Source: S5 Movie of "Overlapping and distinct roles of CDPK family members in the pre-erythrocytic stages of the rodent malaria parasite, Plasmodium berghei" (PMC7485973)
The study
The authors ask what the kinases CDPK1, CDPK4 and CDPK5 do in the stages of the rodent malaria parasite that come before blood infection. Each kinase is fused to an auxin-inducible degron and HA tag (aid-HA) in parasites expressing the plant auxin receptor OsTIR1, so that adding auxin (IAA) targets the tagged protein for degradation.

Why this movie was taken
It is the vehicle control (1% ethanol, no IAA) for the CDPK4-aid-HA line in the motility assay; its partner movie shows IAA-treated sporozoites. Sporozoites dissected from mosquito salivary glands were held 90 min at room temperature with vehicle, mixed with BSA, spun onto an optical-bottom plate and filmed at 37°C on a laser scanning confocal microscope (20x objective). Red is mCherry expressed by the parasites; it marks the sporozoites, not CDPK4. Single panel. The methods give 1 frame per second for 90 frames (the file has 91). No scale bar or clock is seen in the first and last frames.

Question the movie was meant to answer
How do sporozoites with tagged CDPK4 behave on the substrate without auxin: do they stay attached, do they move, and in what pattern?

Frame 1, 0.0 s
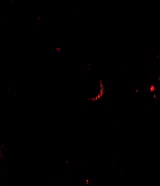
The crescent-shaped cell is a *Plasmodium berghei* salivary gland sporozoite, the stage a mosquito injects into skin, lit throughout its cytoplasm by mCherry. The label reports the cell's shape and position, but not CDPK4. In sporozoites generally, subpellicular microtubules and the underlying membrane complex hold the body in a stiff curve. Micronemes at the front end release adhesins such as TRAP, which grip the substrate. Short actin filaments driven by myosin A beneath the plasma membrane then carry the adhesins rearward, so the cell slides forward without changing shape. On a flat surface the built-in curve turns this into circular gliding, typically at 1–2 µm/s. Albumin and warmth stimulate it, and calcium signalling, in which CDPKs act, regulates secretion and the motor.

Without IAA, CDPK4-aid-HA should remain in place, so this movie asks whether parasites carrying the tagged kinase attach and glide, the baseline for the depleted cells.

At the start, one sporozoite lies with its whole arc in focus, as expected of a cell flat on the substrate, with the bend it would need for circling. A single frame cannot show whether it is adhered or moving, or which end leads. The compact spots elsewhere lack a sporozoite outline and are probably debris or out-of-focus parasites.

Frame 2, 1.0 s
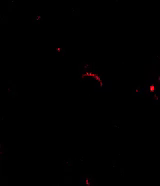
The sporozoite is probably gliding in a circle along its own curve. Its arc has swung about a quarter turn counterclockwise as viewed: the end that led at 0 s has moved on, and the rear now lies near where the front was. The bend still faces the same centre, as expected if rearward-driven adhesins pull a stiff body along the substrate. Because the end positions nearly coincide, a flip around one attached end is possible, but it would have to roll the cell out of plane; the next frames should settle this. Counterclockwise travel is the shortest path between the two positions.

The parasite covered most of its body length, which at roughly 10 µm would be about 9 µm in one second. That exceeds the typical 1–2 µm/s, so the true frame interval may be longer than labelled. The neighbouring spots stayed in place, ruling out stage drift; if they are stuck down they cannot report bulk flow, but a cell swept by flow would not be expected to keep to its own curve. This early movement is consistent with an active motor while CDPK4-aid-HA is undepleted.

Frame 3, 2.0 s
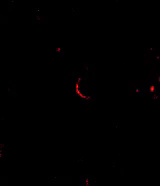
The sporozoite is circling, still held to the substrate. Its arc now occupies the next stretch of the same ring, with the bend facing the same centre and the rear just past where the front was at 1.0 s. Two successive steps around one centre make the flip considered earlier unlikely, since pivoting on one end would have moved that centre. They support gliding in which adhesins are repeatedly engaged, pulled rearward and released, while the stiff cell body keeps its curve.

The shortest path is again counterclockwise, roughly 130–140°, larger than the previous step. In other work, *P. berghei* sporozoites also turn mostly counterclockwise, though sampling this coarse cannot exclude the longer way round. At typical body size this is about one cell length, again well above normal gliding speed, strengthening the suspicion that more than a second passed. With CDPK4 undepleted, this parasite shows adhesion and sustained propulsion together.

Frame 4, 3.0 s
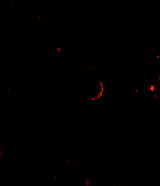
The sporozoite keeps circling and has now closed a lap. Its arc has advanced by about 130° along the same ring, with the rear lying where the front was at 2.0 s. Added to the two earlier steps, this comes to a full turn counterclockwise, assuming the shortest path each time: the cell lies within a few degrees of where it began. The curve still faces a common centre and the ring has barely shifted, so the parasite is neither detaching nor drifting, and the neighbouring spots remain in place.

Such a stable track suggests that new adhesion sites form at the front as those at the rear let go; if the rear stayed stuck, the cell would stall or stretch. In other work the pull on the substrate is strongest at the rear, where bonds must rupture before the cell can advance (PMC12884444). Adhesin turnover and motor force are probably well matched here, though neither is imaged. The advance is again about one body length, with no sign of a pause at this sampling. A lap in roughly 3 s would be implausibly fast, so several seconds probably separate frames. Circling persists with CDPK4 undepleted.

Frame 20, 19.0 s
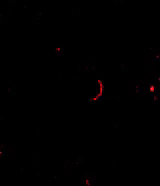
The sporozoite has sustained its circling and still travels counterclockwise around almost the same ring. It made five laps in this interval, advancing about 113° per frame without a stop, and the latest lap again closes after three frames. The track itself shifted sideways by about a seventh of a body length around 13–17 s and then came back, so the parasite is not tied to one point; its bend and mCherry signal persist, as expected of an intact, firmly attached cell.

The parasite probably keeps supplying adhesin to its front while old contacts are cut or pulled free, with continuing ATP supply for myosin A; none of these is imaged. In other work, sporozoites whose TRAP resists rhomboid cleavage glide about one body length, then stick at the rear (PMC3406075). This cell shows no such halting, so release probably keeps up. Steps within the latest lap are unequal, about 95°, 120° and 135°, which could reflect stick-slip adhesion, but sampling is too coarse to tell. This parasite shows persistent gliding without auxin.

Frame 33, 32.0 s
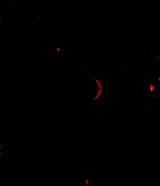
The sporozoite is still gliding counterclockwise and made four more laps at about 111° per frame, with no stop. Its grip did let the track wander: around 22–26 s the whole ring lay nearly a quarter of a body length to one side, then it returned close to its earlier place by about 30 s. The cell neither straightened nor lifted off, and neighbouring spots stayed put, so successive contacts probably formed along a slightly different path and then the old one.

The body spans a little under a third of its circular track, so the rigid crescent probably sets the path while the motor only supplies thrust along it. With a body of about 10 µm, a lap is about 35 µm, which at 1–2 µm/s should take roughly 17–35 s; this again suggests several seconds per frame. The last lap's first step, about 105°, is shorter than the next two, about 125–130°, but one lap cannot show that an adhesion released slowly.

Adhesin turnover therefore probably remains balanced without auxin, though CDPK4's own contribution can be judged only against treated parasites.

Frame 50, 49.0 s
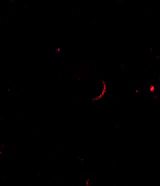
The sporozoite is still circling counterclockwise and remains attached, but its track has wandered and its pace dipped. From about 42 s the ring lay roughly a fifth of a body length to one side of its position at 32 s, and it is already moving back at 49 s; neighbouring spots have not moved with it, so the parasite itself has shifted. The crescent keeps much the same bend. The cell is therefore not tethered to one fixed point: fresh adhesions probably form along a slightly different path on some laps, and small differences in grip or release shift the circle.

It made five laps in this interval, but between about 36 and 46 s it advanced only about 99° per frame, against about 111° over the preceding interval. No single step halts, so stronger drag from adhesions or a weaker drive for a few laps would both explain it, and neither is imaged. The latest lap is quicker, with steps of about 100–120°. Motor output and adhesin turnover thus recover without auxin.

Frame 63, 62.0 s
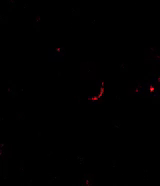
The sporozoite keeps circling counterclockwise without a stop, covering four laps since 49 s at about 110° per frame, so the slower spell before 49 s did not last. The pace within a lap is less regular: the latest three steps are about 130°, 95° and 130°, together only some 10° short of a full turn. A moment of extra drag followed by release could produce this, but one lap sampled three times cannot establish it. Adhesin delivery and release probably still keep up with the motor.

The track has moved back by about a tenth of a body length since 49 s to where it lay earlier, and it has stayed there from about 51 s, a small wander rather than detachment.

The unchanged handedness suggests that the same side of the cell stays against the substrate. In other work, sporozoites on flat supports circle mainly counterclockwise, and their asymmetric microtubule corset is thought to give them a substrate-facing side (PMC12884444). Without auxin, directional gliding persists.

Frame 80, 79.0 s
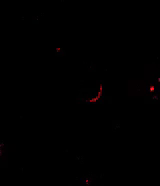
The sporozoite is still circling counterclockwise, attached and evenly bent, but it faltered twice. It made five laps since 62 s, at about 114° per frame until 70 s. Then it advanced only about half its usual distance between 70 and 71 s, and less than half between 75 and 76 s; in both cases the next step was of ordinary size, with no catch-up. These are probably brief slowdowns or pauses. A rear adhesion that let go late could cause them: in other work, sporozoites that cannot cleave TRAP efficiently stick at the rear before moving on (PMC3406075). A dip in motor drive would look the same here.

Both short steps shrink toward no movement, as a pausing counterclockwise glider would show; clockwise motion, the longer way round, would need sudden surges instead.

The latest lap's steps are roughly 115°, 125° and 100°, so propulsion resumed. The ring wandered by only about a tenth of a body length while neighbouring spots stayed put. The cell has now made about two dozen laps, consistent with lasting adhesin supply and motor output in this one untreated parasite.

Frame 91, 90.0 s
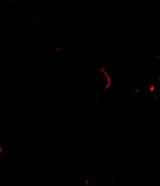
The sporozoite ends the movie still gliding counterclockwise, but its circle has slid sideways by roughly 0.4 of a body length since 79 s, the largest wander so far. Neighbouring spots stay put, so the shift is the parasite's own. Most of it came between about 82 and 86 s; the latest lap, with steps of about 105°, 115° and 120°, stays on the displaced ring.

The cell completed just over three laps. It advanced only about 96° per frame until 87 s, then about 112° in the last frames. The slowing was spread over some eight steps, so one late-released adhesion explains it poorly; several laps of stronger or less even grip fit better, and could also have nudged the path. This is a guess, since adhesion is not imaged. The recovery argues against a tiring motor.

Without auxin, this parasite remains attached and circles throughout, its shape and handedness preserved. That makes it a motile baseline, but one cell cannot show how much CDPK4 contributes.

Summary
One mCherry-labelled sporozoite glides in circles from 0 to 90 s. In sporozoites generally, secreted adhesins such as TRAP grip the substrate, myosin A drives them rearward along actin filaments, and cleavage and rupture free old contacts. A microtubule-stiffened crescent turns this thrust into a circle.

The first lap (0–3 s) is a full turn, apparently counterclockwise. Followed through every frame, the cell makes about 27 laps, typically advancing 107°, about one body length, per frame, and never stops for long. It slows mildly around 36–46 s and again from about 70 to 87 s, with two half-size steps at 70–71 and 75–76 s, and recovers each time, so a lasting decline is not established. The bend persists, while the ring wanders, most strongly after about 82 s. Neighbouring spots stay put, so the wander belongs to the parasite. Grip, release and thrust thus probably stayed closely matched, with brief lapses.

At a typical body length of about 10 µm, the labelled times imply roughly 10 µm/s, far above the usual 1–2 µm/s (PMC12884444), so the true frame interval is probably several seconds. Sporozoites in two other vehicle movies of this study advance about 95° per frame, as expected if they share that interval.

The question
Without auxin, this sporozoite stays attached, keeps moving at this sampling and circles. The 0–3 s frames establish the pattern, laps at 19, 32, 49, 62 and 79 s repeat it, and 90 s ends it with the cell still gliding. The movie answers clearly for this parasite but only partly for the population, since one cell cannot give the motile fraction. Direction is the shortest-path reading; the short steps support it, because they shrink toward no movement. Absolute speed is uncertain. In the partner movie, the IAA-treated sporozoite stays in one place, tilting to and fro and partly out of focus, and never circles. The contrast fits a need for CDPK4 in productive gliding, but it is one cell against one cell, and neither CDPK4 level nor activity is imaged; counts of many cells are needed.

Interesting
The circle shifts in episodes: by about 0.15–0.25 of a body length around 13–17, 22–26 and 42–48 s, returning each time, and by about 0.4 from 82 s without returning before the end. Uneven adhesion turnover could do this. I am confident of the wander, less so of its cause; faster imaging with traction force or reflection interference microscopy would test it.

The two short steps, at 70–71 and 75–76 s, stand well outside the usual spread and have no catch-up step after them. They could be late release of a rear adhesion or a dip in motor drive. Confidence that they are real is fairly high, though an irregular frame interval cannot be excluded; confidence in the cause is low. Smaller unevenness within laps is too coarsely sampled to call stick-slip. Filming several frames per second, with and without impaired TRAP cleavage, would tell.

Turning handedness apparently never changes, so the same side of the cell probably stays against the substrate. Confidence is moderate, given the coarse sampling. Faster imaging of many cells, with labelled microtubules, could link handedness to their asymmetry and show whether losing CDPK4 alters it.

